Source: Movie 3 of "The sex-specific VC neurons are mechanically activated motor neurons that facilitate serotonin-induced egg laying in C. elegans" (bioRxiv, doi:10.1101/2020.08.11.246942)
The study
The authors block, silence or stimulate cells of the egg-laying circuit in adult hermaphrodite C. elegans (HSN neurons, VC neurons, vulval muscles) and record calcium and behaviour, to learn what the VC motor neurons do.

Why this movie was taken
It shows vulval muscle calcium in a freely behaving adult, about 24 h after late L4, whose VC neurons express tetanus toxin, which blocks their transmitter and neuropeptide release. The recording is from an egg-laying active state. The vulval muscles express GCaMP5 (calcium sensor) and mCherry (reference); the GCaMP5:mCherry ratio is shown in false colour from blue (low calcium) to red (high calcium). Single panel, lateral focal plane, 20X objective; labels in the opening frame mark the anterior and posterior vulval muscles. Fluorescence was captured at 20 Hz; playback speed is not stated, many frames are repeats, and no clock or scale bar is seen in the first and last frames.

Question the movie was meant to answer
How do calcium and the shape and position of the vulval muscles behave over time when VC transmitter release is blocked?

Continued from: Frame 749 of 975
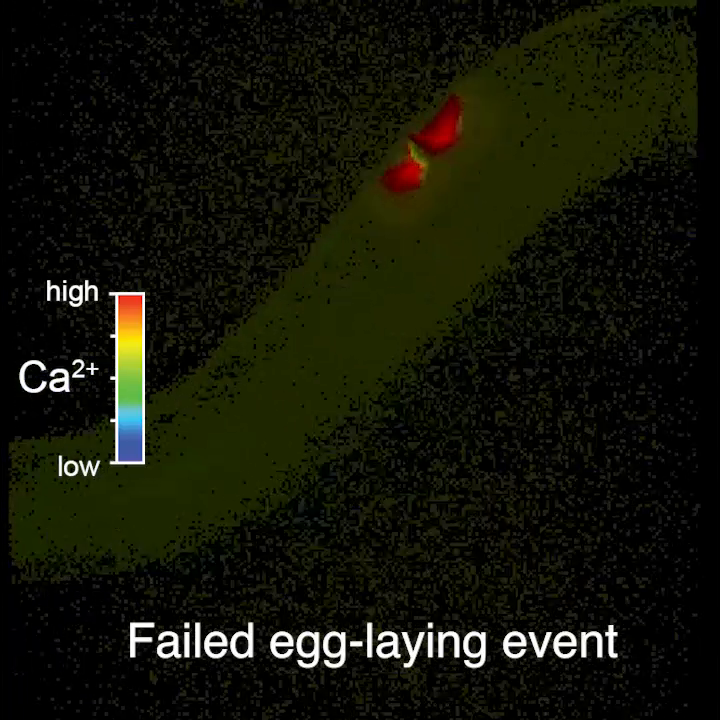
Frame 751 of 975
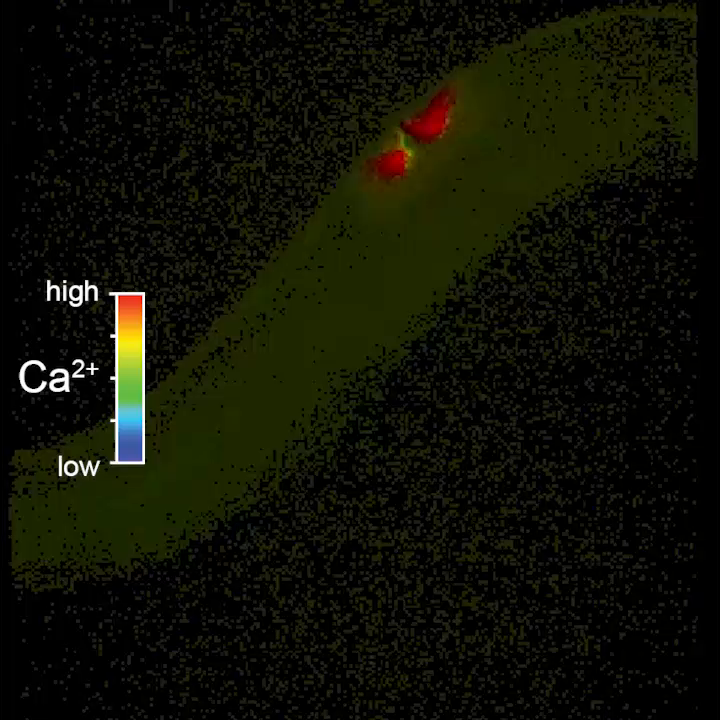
The vulval muscles have only just begun to relax, and little has changed. Both group bodies remain at the top of the GCaMP5:mCherry scale, the slit-facing tissue on the posterior side stays intermediate, and no egg emerges. The small further dimming is close to the flicker between neighbouring frames. The vulva still sits on a nearly straight stretch of ventral side, with the convex bend approaching from the anterior.

The authors' caption has gone, so they apparently count the event as finished while calcium is still high. Because it came and went with no clear fall and rise between, I now doubt that it was placed ahead of a later transient: they probably count the prolonged plateau as a fourth failed attempt, with new drive arriving before the muscles had relaxed and any added calcium hidden at the ceiling. Without VC release, then, drive may repeat or persist without expelling an egg. Whether calcium clears in the coming convex bend is still open.

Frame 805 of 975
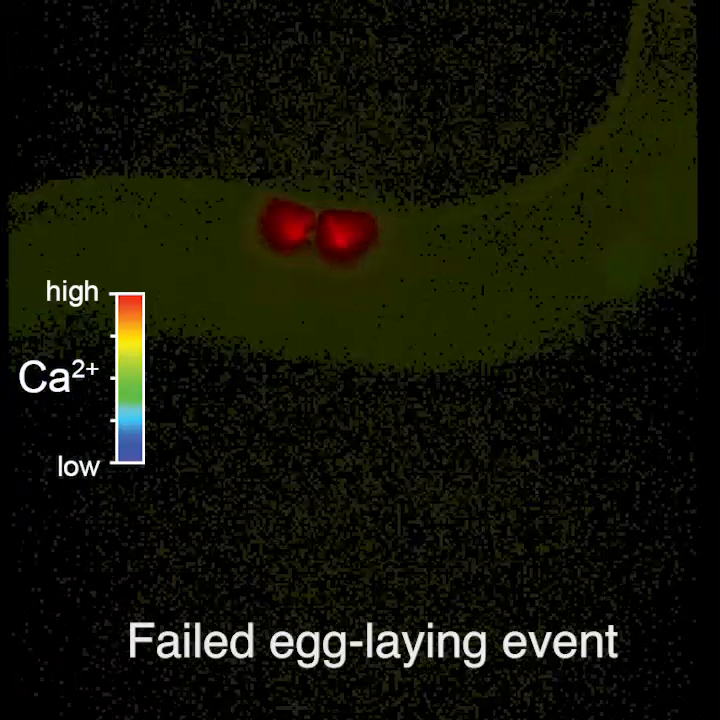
The vulval muscles have fired another two-sided transient before fully clearing the last one, still with no egg emerging. In the convex bend, calcium fell further in both groups but stayed well above rest: the anterior group remained fairly high, while the posterior body became mixed and its slit-facing tissue dropped to low-intermediate. As the bend moved on toward the tail, the anterior group returned to the top of the GCaMP5:mCherry scale while the posterior was still intermediate, and the posterior then caught up quickly.

This answers the open question: excitation did not bridge the convex bend unchanged. Partial clearance followed by a rise on leaving it again favours phasic locomotor drive, probably body motor neuron acetylcholine on muscles kept excitable by HSN modulators. The returning caption marks this as a separate failure, supporting the view that the previous one labelled the long plateau.

Both groups have bunched into rounded masses that nearly touch, consistent with contraction, but no parted vulva is visible. Without VC release, recruitment again succeeds while effective opening apparently does not.

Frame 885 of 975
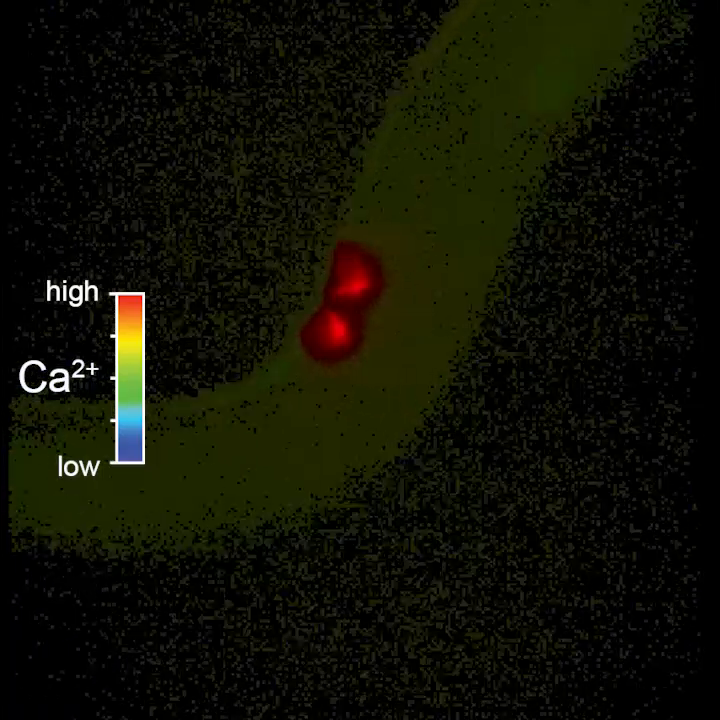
The vulval muscles have held their latest two-sided transient right through the concave bend, still without expelling an egg. Both groups stay at the top of the GCaMP5:mCherry scale as the bend passes the vulva and moves on toward the tail, though any change above that ceiling is hidden. The authors' caption has ended while calcium is still high.

The last two plateaus have outlasted this posture, the first two-sided event began to fade near its deepest point, and only the second decayed on entering it. Drive may last while ventral motor neurons bend this region, with HSN modulators or uterine stretch probably prolonging it.

The groups were spread as the bend arrived, pressed closer in its depth without quite closing to the low-calcium spacing, and are spreading again before the ventral side has straightened. They now stand more than a quarter wider than this posture gives at low calcium, while calcium shows no fall, so active pull on the lips is more likely than unbending or relaxation alone. No egg has emerged: without VC release, sustained calcium again parts the muscles only partly, although egg position remains unseen.

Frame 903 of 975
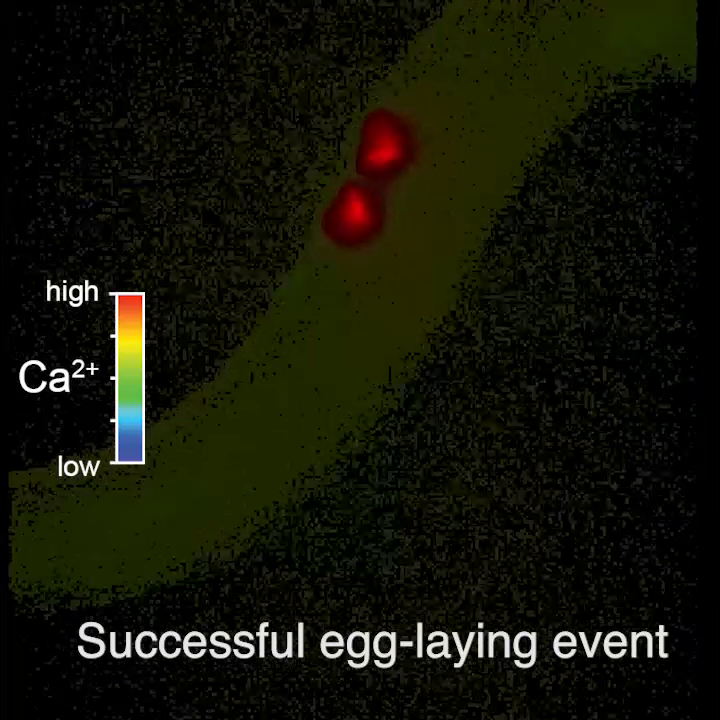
The vulval muscles are now being pulled apart while both groups stay fully excited, and the vulva is very probably opening. The anterior and posterior groups remain at the top of the GCaMP5:mCherry scale, but their spacing has grown by about a third since the concave bend began to leave, and the narrow waist joining them thins to almost nothing. They already stand farther apart than at any earlier time in the movie, about half as far again as this nearly straight posture gives at low calcium, so unbending cannot account for it. The partial spreads in the failed events were smaller, and here no fall in ratio suggests relaxation, although a modest fall could hide above the ceiling.

The authors' caption now announces a successful event, but no egg is visible yet. If one emerges, VC release is not strictly required for opening. Prolonged drive through body motor neurons and HSN modulators, perhaps with an egg finally well placed, may eventually suffice. The defect would then be inefficient conversion of calcium into opening, rather than a complete block.

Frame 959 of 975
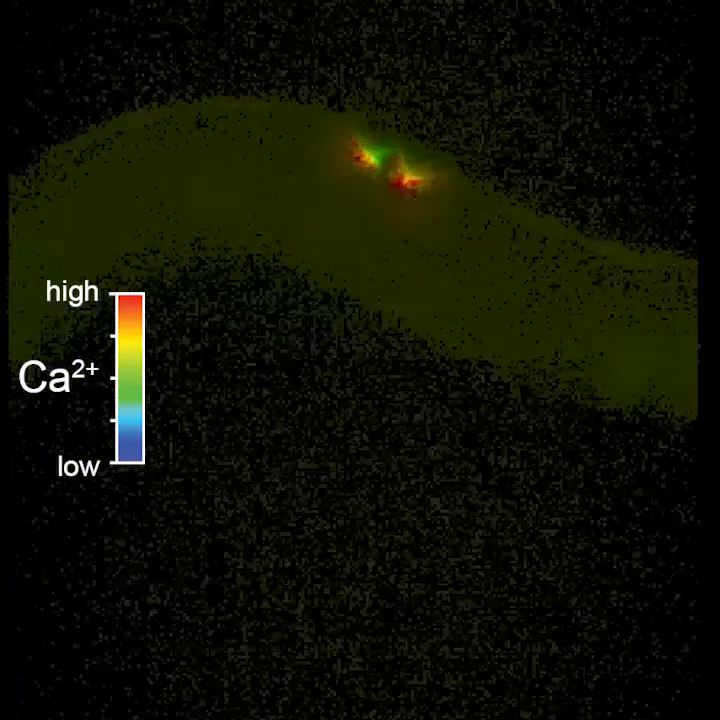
The vulval muscles opened the vulva and an egg almost certainly came out, and calcium is now leaving both groups. With both still at the top of the GCaMP5:mCherry scale, they were driven apart to about one and a half times their resting spacing (frame 907). By frame 909 a faint, unlabelled body, about as dim as the worm itself, juts out from the ventral side between them. Within a few more frames it lies against the body beside the vulva and is then lost, while the groups snap back to near their normal spacing. Nothing comparable left the vulva in the failed events, and the authors score this one as successful.

So VC release is not strictly required for egg expulsion. The opening came as the vulva left a concave bend after a long plateau, without a visible new calcium rise. What differed was how far the muscles parted, probably helped by a well-placed egg pushing the lips.

Calcium fell only after the egg was out, starting in the posterior group's slit-facing tissue as the vulva became convex, then more widely while both patches dimmed and shrank. In normal animals, relaxation and calcium decay also follow egg release (PMC5142809). The notch now between the groups fits relaxation.

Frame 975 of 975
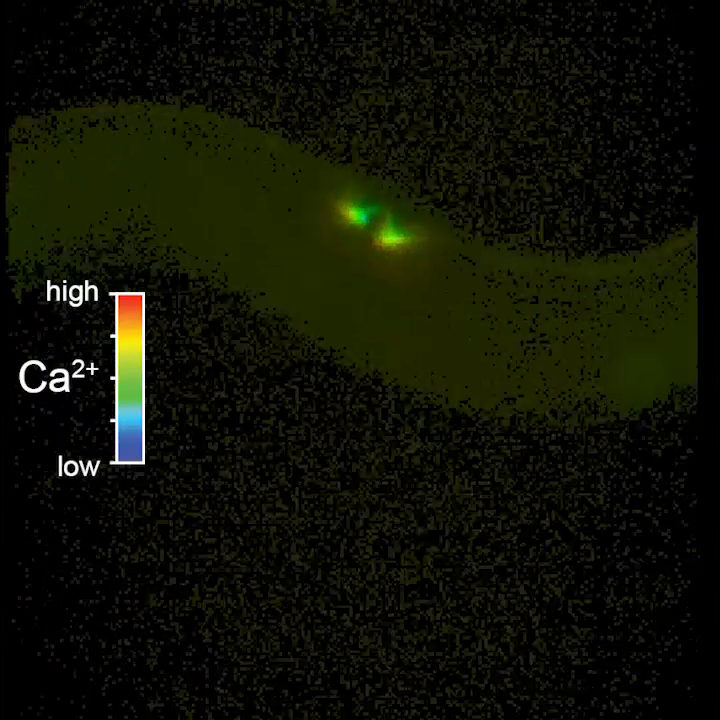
The vulval muscles are relaxing together as the recording ends. The GCaMP5:mCherry ratio falls steadily in both groups, from patches still at the top of the scale to intermediate, lowest on the posterior group's slit-facing side and slowest at the deep edge of the anterior group. The two groups draw closer as the ventral side straightens, so the notch between them is a sign of relaxed, closed muscle rather than of an opened vulva.

The vulva has left the crest of the convex bend, the phase in which calcium rose before, yet no new rise has begun. Locomotor phase therefore probably permits firing rather than guaranteeing it. Less uterine stretch after an egg leaves, or the uv1 cells, which egg passage activates and which then inhibit the circuit with tyramine (PMC5142809), might reduce drive, though the movie may simply stop too early.

Overall, muscles without VC release still twitched, recruited both sides, held long plateaus and parted to varying degrees, but the authors' captions count five failures before one success. This favours VC output helping convert excitation into opening, although one animal without a control cannot prove it.

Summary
The vulval muscles pull the vulval lips apart to release eggs. From other work, HSN modulators make them excitable and body motor neurons probably time their firing (PMC5142809); here the VC neurons cannot release transmitter. There is no clock, so times are frame numbers. The muscles began at rest (frame 1). The anterior group then fired two strong transients, peaking near frames 93 and 219; the posterior stayed low in the first and reached about mid-scale in the second. Next came four separable two-sided transients, with the anterior group leading each time, rising near frames 340, 497, 625 and 787. Every rise began around the crest of a convex ventral bend or just past it, the third starting slightly before. Calcium cleared nearly to rest by frame 607, but later plateaus lasted through concave bends. The authors' captions count five failures, then a success. In that last event, with calcium still at the scale's ceiling, the groups parted widely (frames 895-911) and a faint body, almost certainly the egg, left the vulva (909-919). Calcium fell afterwards, and both groups were relaxing together at the end (frame 975).

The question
Without VC release, vulval muscle calcium still rises strongly, recruits both sides and holds for long periods (about frames 375-433, 505-529, 631-739 and 797-929). Calcium and muscle movement are only loosely matched. At low calcium the spacing of the two groups simply follows the body bend, closing in concave and widening in convex posture. The second two-sided event produced no spread beyond that. The others spread the groups partly, by up to roughly a third or more over the same posture at low calcium, and nothing came out. Only the successful event parted them to about one and a half times the resting spacing, after which they snapped back at once. Excitation is therefore preserved, while its conversion into full opening is unreliable. Brightening also changes the patches' apparent shape, and eggs carry no marker, so the failures rest on the captions plus the absence of anything leaving the vulva. One animal without a control cannot show that VC loss causes the failures.

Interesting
First, strong rises began around the crest of a convex bend, as the vulva headed for a ventral bend. This resembles normal animals, so body motor neurons or stretch feedback could gate firing independently of VC release. I am fairly sure of the timing, less of the cause; the final crest brought no rise. Recording curvature with calcium in many animals, then silencing VA/VB neurons or immobilising the worm, would test it.

Second, opening was graded and came without a visible new calcium rise: the fifth failure ran straight into the success at the ceiling, and the egg left as the vulva came out of a concave bend. Opening may depend on vm2 force, egg position or body posture rather than on calcium alone. Confidence is moderate for the opening and low for the cause, because the ceiling hides changes. A lower-affinity sensor with brightfield imaging of the lips and eggs would test it.

Third, the anterior group led every two-sided transient, and slit-facing posterior tissue often cleared first in later events. Motor input or calcium clearance may differ between the groups. I am fairly sure of the order in this animal only. Imaging vm1 and vm2 separately, with controls, would test it.

